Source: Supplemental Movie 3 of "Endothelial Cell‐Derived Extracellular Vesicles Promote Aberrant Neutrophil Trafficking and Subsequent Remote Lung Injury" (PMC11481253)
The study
The authors study neutrophils (PMNs) and the endothelial cells lining blood vessels in sepsis, and ask how neutrophil traffic across vessel walls relates to lung injury. Sepsis is modelled in C57BL/6J mice by cecal ligation and puncture (CLP).

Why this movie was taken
It is part of the description of neutrophil behaviour in the lungs of living, anaesthetised CLP mice, by confocal intravital microscopy. Antibodies were injected intravenously: anti-CD31 marks vessels (shown red) and anti-Ly6G marks neutrophils (shown green). Single panel, 15 frames. The printed clock runs from 00:00:44 to 00:11:00, about 44 s per frame (the methods state 30 s intervals). Scale bar 25 µm. Related lung imaging was done 12 h after surgery; the time for this movie is not stated separately.

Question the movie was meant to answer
How do individual neutrophils move over time relative to the vessel walls and lumen in the lung of a septic mouse?

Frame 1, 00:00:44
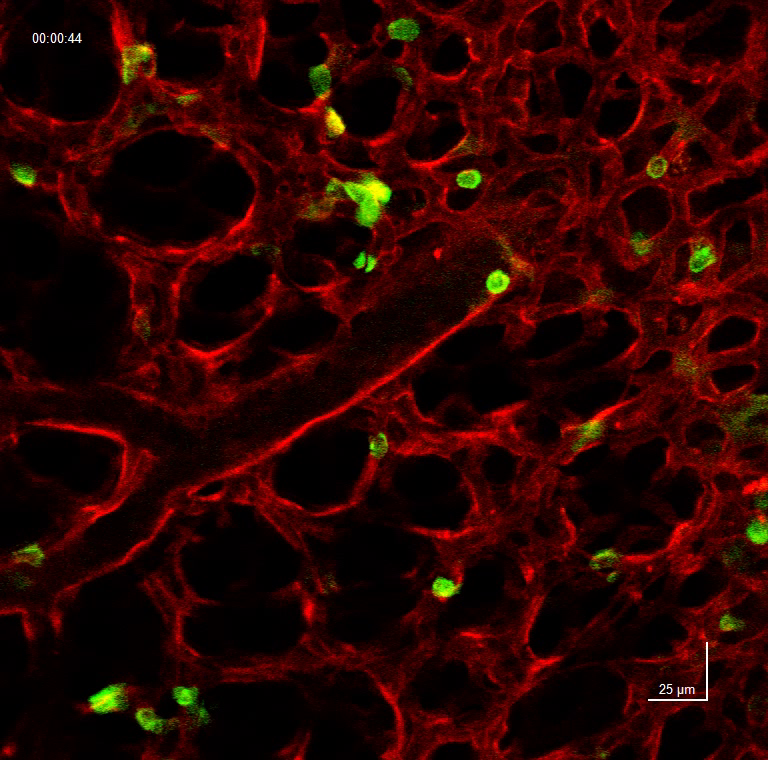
This is the gas-exchange surface of a living lung, where capillaries wrap around alveoli. Anti-CD31 outlines the endothelium as a mesh around unlabelled spaces, mostly alveolar air, while a wider vessel, roughly 28 µm across, crosses the mesh. Its flow direction is unknown, so I cannot call it an arteriole or a venule. Its interior is dark because plasma and red cells carry no label.

Mouse lung capillaries are narrower than 5 µm, so even in health neutrophils must deform to pass and many linger there (PMC12126238). In sepsis, activated neutrophils stiffen and adhere, which prolongs retention and can precede crossing of the endothelium. The movie tests which cells stay, crawl, detach or cross.

At this moment, about 30 neutrophils or small clusters occupy this field of the septic lung. Most lie singly along capillary walls, several bunch beside the large vessel, and another group sits near a lower alveolus. One round cell rests against the luminal side of the large vessel's wall, its Ly6G brightest at the rim, as expected for a surface protein. Another lies within a small CD31-bordered space and might be outside the blood, but one optical section cannot settle that. Intravenous antibody also favours cells in blood, so neutrophils that emigrated earlier may be missed. Arrest and crawling cannot yet be distinguished.

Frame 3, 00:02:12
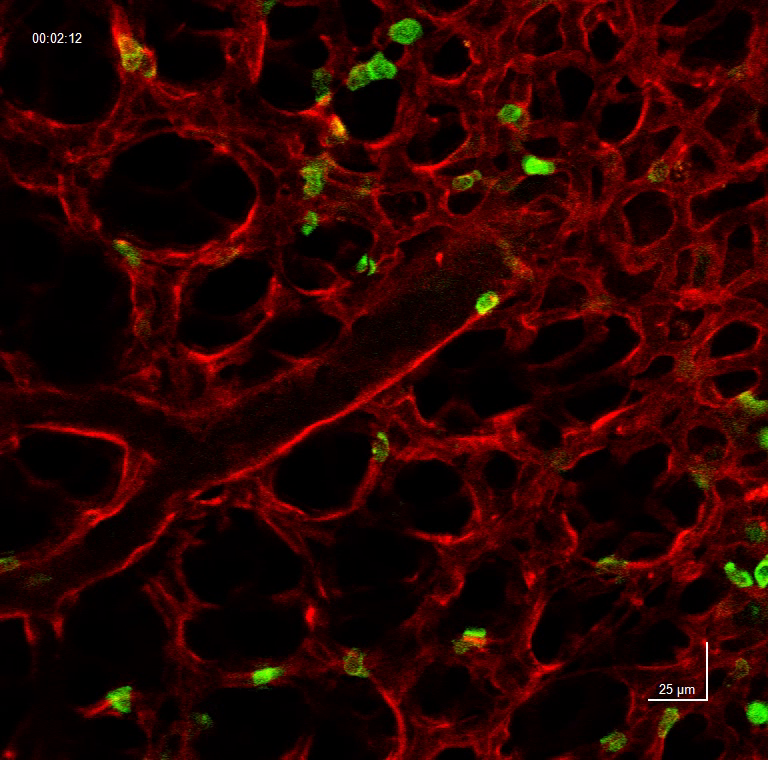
The septic lung's neutrophils show several behaviours at once: some stay put, one creeps, and many come and go. The cell on the large vessel's wall has moved about 9 µm along it in 88 s while elongating, mostly in the second half. That is a crawling pace, far slower than typical rolling or free flow, so it is probably held by integrins, which this movie does not label.

In the capillaries, two Ly6G-labelled crescents beside this vessel hold position. Together they span only about 9 by 8 µm, so they may be a single cleft neutrophil rather than a pair. A cell on an alveolar wall below the vessel also stays. Elsewhere turnover is fast: the bright cluster breaks up, and another cell appears just outside the large vessel at 00:01:28 and is gone 44 s later. Since the CD31 mesh barely shifts, the neutrophils themselves are moving, probably by stop-and-go capillary transit, though identities are uncertain and cells may leave the focal plane.

The cell I thought might be extravascular now stretches along the space's CD31 rim, which favours a capillary position without proving it. No exit from blood is evident.

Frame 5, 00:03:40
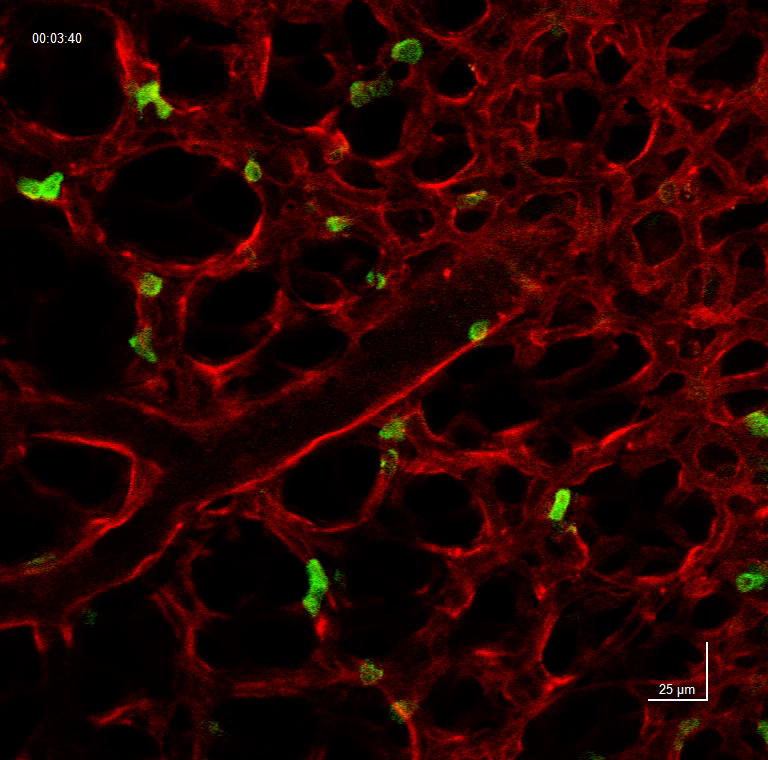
The septic lung is holding some neutrophils while passing others through the same capillary bed. Measured against the CD31 mesh, which shifts about 6 µm late in the interval, the cell on the large vessel crawls roughly 9 µm further. It covers most of that while elongated, then slows and rounds up. Stretching and shortening suggest actomyosin-driven crawling. Its body presses closer to the wall but remains on the luminal side of continuous CD31.

The paired crescents beside the vessel shrink slightly in place, and the alveolar-wall cell still holds. A second neutrophil arrives just beside the latter by 00:02:56 and stays, perhaps because narrow segments or sticky endothelium slow the cells that follow; contact signalling is another possibility. Near the largest alveolus, two neighbours come to touch.

Elsewhere turnover continues: a cell under the large vessel, against the outer side of its wall, lasts one frame, and a rod-shaped one, about 13 by 6 µm, appears in a septum, probably moulded by its capillary. The stretched cell on the small space's rim stays put, and no exit is evident.

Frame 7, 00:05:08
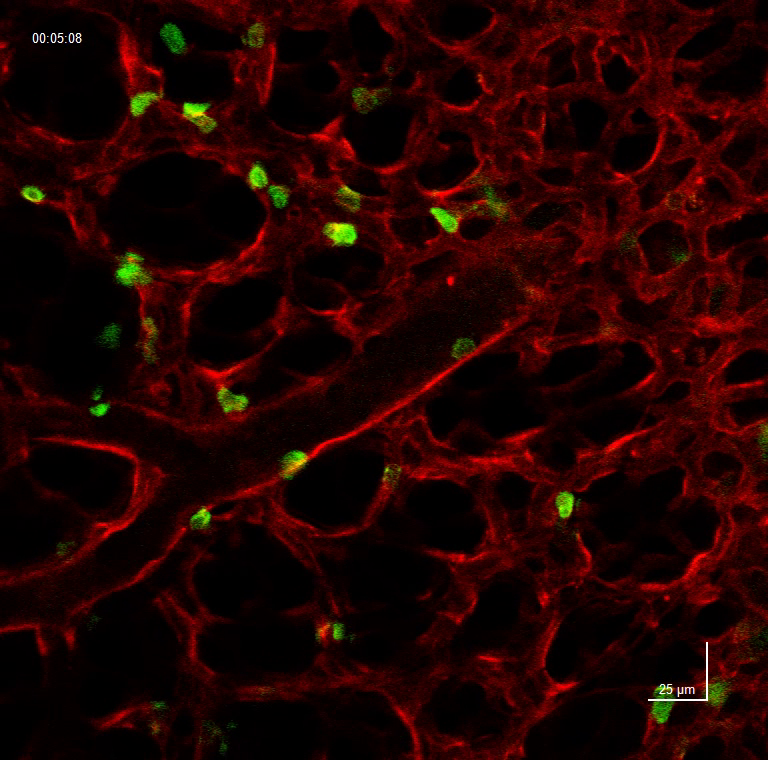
The large vessel gains new neutrophil contacts, while retention in the capillaries proves reversible. Corrected for tissue drift, the crawling cell advances another 9 µm or so along the wall in the same direction, in two similar steps. It is rounder and dimmer by the end, so it may be loosening or tilting out of the optical section.

Further along that wall, two more cells are bright by 00:05:08. The lower sits where the CD31 line is interrupted or thinned over roughly 8 µm, perhaps the mouth of a side capillary. Evenly faint Ly6G already straddled that spot 44 s earlier, resembling a dim round cell in the lumen at that time; even, faint, sharply edged signals suit neutrophils passing during the scan. The upper new cell overlaps the CD31 line, with about two-thirds of its section on the luminal side and a small bulge beyond. That could be the start of crossing, but one frame cannot separate it from overlap, and neutrophils carry some CD31 themselves.

The crescents beside the vessel give way to a larger bright cell at 00:04:24, and the site is empty at 00:05:08. On the alveolar wall below the vessel, the later arrival has gone while the first cell stays. In a septum further off, two bright cells leave only small remnants. Minutes-long holding therefore probably reflects temporary adhesion or squeezing, although loss of focus remains possible. No exit is demonstrated.

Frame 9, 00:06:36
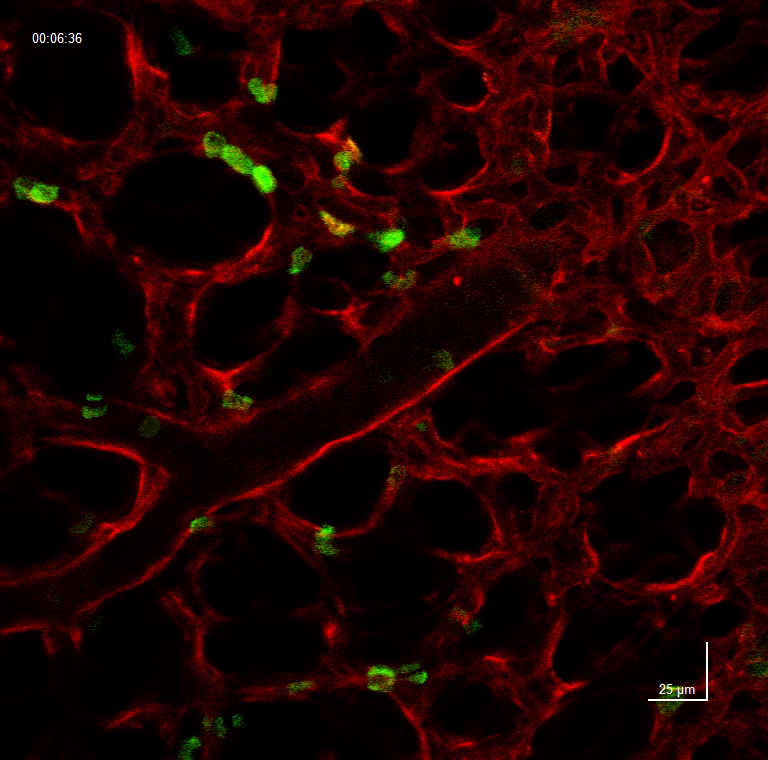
A neutrophil on the large vessel's wall now gives this movie's best candidate for crossing the endothelium. At 00:05:08 it lay mostly on the luminal side. By 00:05:52 it has slid 8-9 µm, stretched to about 15 by 6 µm, and straddles the CD31 line with roughly three-quarters of its section on the outer side, where an alveolar septum joins. By 00:06:36 it is gone. Squeezing outward through an endothelial junction would look like this, but CD31 stays continuous there, and a tilted wall or a septal capillary opening at that corner could give the same picture. The cell newly seen beneath the nearby alveolus cannot be linked to it.

The long-tracked crawler moves only about 4 µm by 00:05:52, then about 8 µm in the next 44 s, still in the same direction. It stays dim and its centre now lies about 6 µm inside the CD31 line, perhaps on a wall surface outside the optical section. The lower wall cell stays but flattens. Several evenly faint round cells appear briefly in the lumen, probably carried by blood.

In the capillaries, a pair on the largest alveolus's rim becomes a single file of three, suggesting that a slow or tightly fitting leader delays those behind. A septal cell just above the vessel holds, while a bright one below the vessel narrows and then vanishes.

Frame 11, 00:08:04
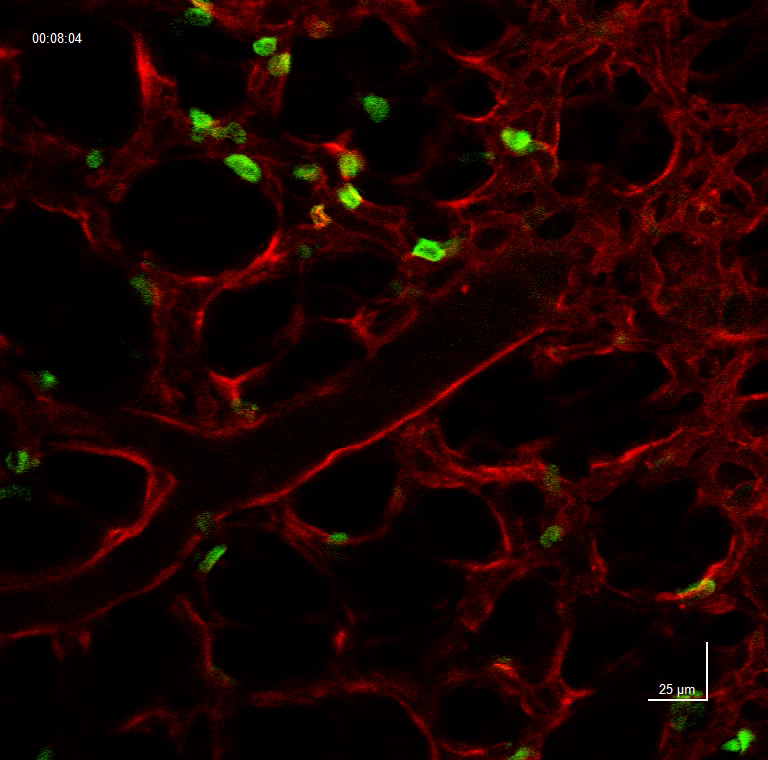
The septic lung's large vessel has now lost nearly all its visible neutrophil contacts. By 00:07:20 the long-tracked crawler has shifted only 3-4 µm relative to the tissue, back against the CD31 line, and by 00:08:04 it is gone. Having crawled for over six minutes, it may have detached into flow, left the optical section or crossed; no intermediate shows which. The lower wall cell persists but dims, while a bright rod-shaped neutrophil appears about 15 µm away, just outside the vessel. Because the wall cell is still there, the newcomer more likely came through a septal capillary.

In the capillaries, the file of three on the largest alveolus breaks up within 44 s, so that hold-up was reversible. On a distant alveolus, a new arrival stays and flattens along the CD31 rim, probably moulded by its capillary.

Another neutrophil appears over an alveolar space and remains there. It could be in the airspace, but intravenous labelling makes a capillary just out of focus at least as likely.

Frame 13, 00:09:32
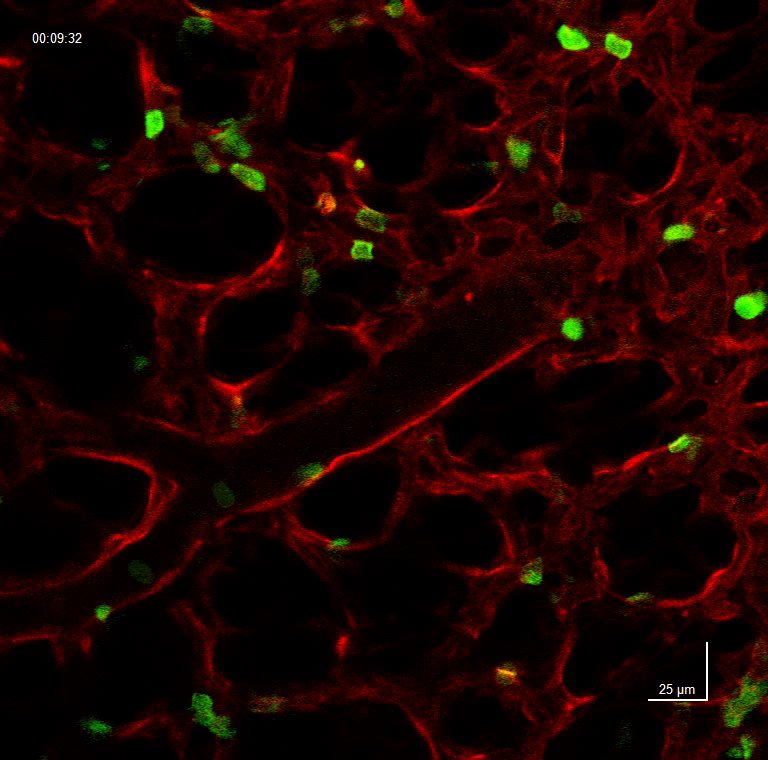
The septic lung keeps renewing its intravascular neutrophils, and the large vessel gains contacts again. Its earlier lower-wall cell fades and the rod-shaped neighbour disappears by 00:08:48, while a small cell settles further along that wall and stays. By 00:09:32 another lies on the luminal side of the CD31 line, within about 2 µm of where the possible crossing cell sat at 00:05:08. It could be that cell returning to the lumen, which would be reverse migration, but the spot was empty from 00:06:36 to 00:08:48, so a new arrival at a favoured adhesion site is at least as likely. A bright round cell also sits where capillaries meet the vessel. Evenly dim cells change position in the lumen, as expected for passing blood cells.

In the capillaries, the septal neutrophil just above the vessel shrinks to a faint remnant. Higher in the mesh, toward the largest alveolus, a bright cell leaves its site and similar cells appear in two successive steps of about 15 µm in one direction, probably one neutrophil moving at roughly 20 µm/min, by crawling or being pushed by flow. The oval cell on the largest alveolus's rim holds while others bunch near it again, so slowing recurs there.

The neutrophil over the alveolar space is gone by 00:08:48, which favours transient capillary passage over settled airspace entry. Exit remains unproven.

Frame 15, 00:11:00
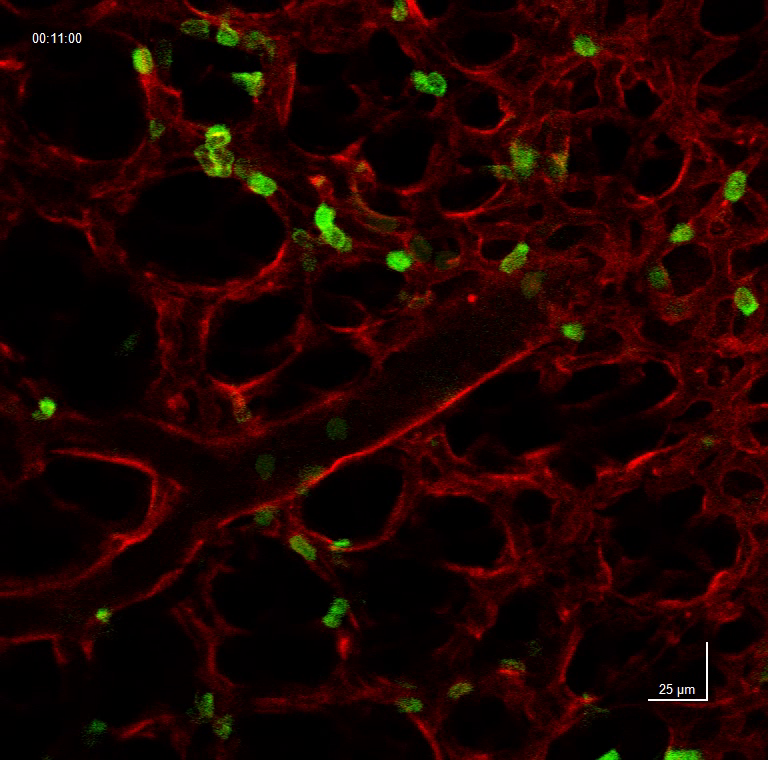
The septic lung's neutrophils are still queueing and passing rather than settling or visibly leaving the blood. On the largest alveolus's rim they form a single file of three by 00:10:16, with another cell close behind. By 00:11:00 the end position nearest the large vessel is empty, an oval cell lies on the rim and others overlap behind it. Hold-ups recur here while the CD31 mesh barely moves, so this capillary route is probably narrow or unusually adhesive. Nearby, the neutrophil that had been stepping through the mesh probably makes one more step of about 15 µm by 00:10:16, seen as a ring-labelled cell, then holds within 2 µm to 00:11:00 as a second comes to touch it.

In the large vessel, the wall cell stays within a few micrometres, still mostly on the luminal side, but dims. The round cell at the capillary junction and the small one further along persist, and evenly faint luminal cells keep changing. Below the vessel, a septal cell appears by 00:10:16 and stays; two more then line up between it and the vessel. The wall cell remains, so they more likely arrived by septal capillaries than by crossing.

Over ten minutes, this section shows arrest, crawling, stop-and-go transit and one possible wall crossing at 00:05:52, but no proven exit from blood or return to it.

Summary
In the septic lung, neutrophils remain mostly associated with the CD31-positive vessels and alternate between holding and moving. Lung capillaries are narrower than 5 µm, so neutrophils must deform to pass (PMC12126238), and in sepsis stiffening and adhesion slow them further. Here some cells held for minutes and then left, while others came and went within 44 s.

In the large vessel, one neutrophil crawled along the inner wall in a mostly steady direction, covering nearly 40 µm relative to the tissue between 00:00:44 and 00:06:36, with pauses and shape changes. Its body stayed on the luminal side throughout; by 00:08:04 it was gone, its fate unseen. A second wall cell, mostly luminal at 00:05:08, lay mostly beyond the CD31 line at 00:05:52 and was gone 44 s later. A luminal cell occupied nearly the same spot from 00:09:32 to the end.

On the largest alveolus's rim, neutrophils formed a file of three by 00:06:36, broke up, and queued again by 00:10:16. Rod-shaped cells at 00:03:40 and 00:08:04 were probably moulded by capillaries. The population was thus continually renewed, without proven exit from blood.

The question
The movie answers this partly. Individual neutrophils hold, crawl along the luminal wall, line up in capillaries, or appear and disappear between frames. Crawling is clearest from 00:00:44 to 00:06:36, and queueing at 00:06:36, 00:10:16 and 00:11:00. Evenly faint luminal cells, as at 00:05:52 and 00:10:16, were probably carried by blood.

If this is Movie 3, its caption names reverse transendothelial migration, movement from outside the endothelium back into the lumen, as described in cremaster venules (PMC4504024). The wall cell at 00:05:08-00:05:52 moves the other way, outward. The luminal cell at the same spot at 00:09:32 could be its return, but nothing was visible there for four frames. One optical section, 44 s sampling and intravenous antibody prevent a firm verdict on either direction.

The movie also cannot attribute these behaviours to sepsis. This field held about 2-3 neutrophils or clusters per 100 by 100 µm, close to the study's sham movie (about 2) and well below its other septic movie (8-9), and the sham field also shows wall contacts and faint luminal cells. These are single fields, not group comparisons.

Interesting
1. A wall neutrophil shifts from about two-thirds luminal at 00:05:08 to about three-quarters outside the CD31 line at 00:05:52, and a luminal cell reappears within about 2 µm at 00:09:32. This could be crossing and return, or a favoured adhesion site beside a septal capillary opening. I am fairly sure of the positions, unsure of the cause. Rapid volumes with a junction label and single-cell photoconversion would separate these.

2. Neutrophils queue repeatedly on the same alveolar rim (00:06:36, 00:10:16, 00:11:00). The segment may be narrow, unusually adhesive or simply busy. I am fairly sure of the recurrence, unsure of the cause. Faster volumetric imaging with a plasma dye, with and without integrin blockade, would test this.

3. The wall crawler kept mainly one direction at roughly 6.5 µm/min, with pauses. This could reflect guidance by flow or endothelial cues. I am fairly sure of the path, but flow direction is unknown and it is one cell. Tracer beads would give flow direction; blocking LFA-1 or Mac-1 would test the adhesion.

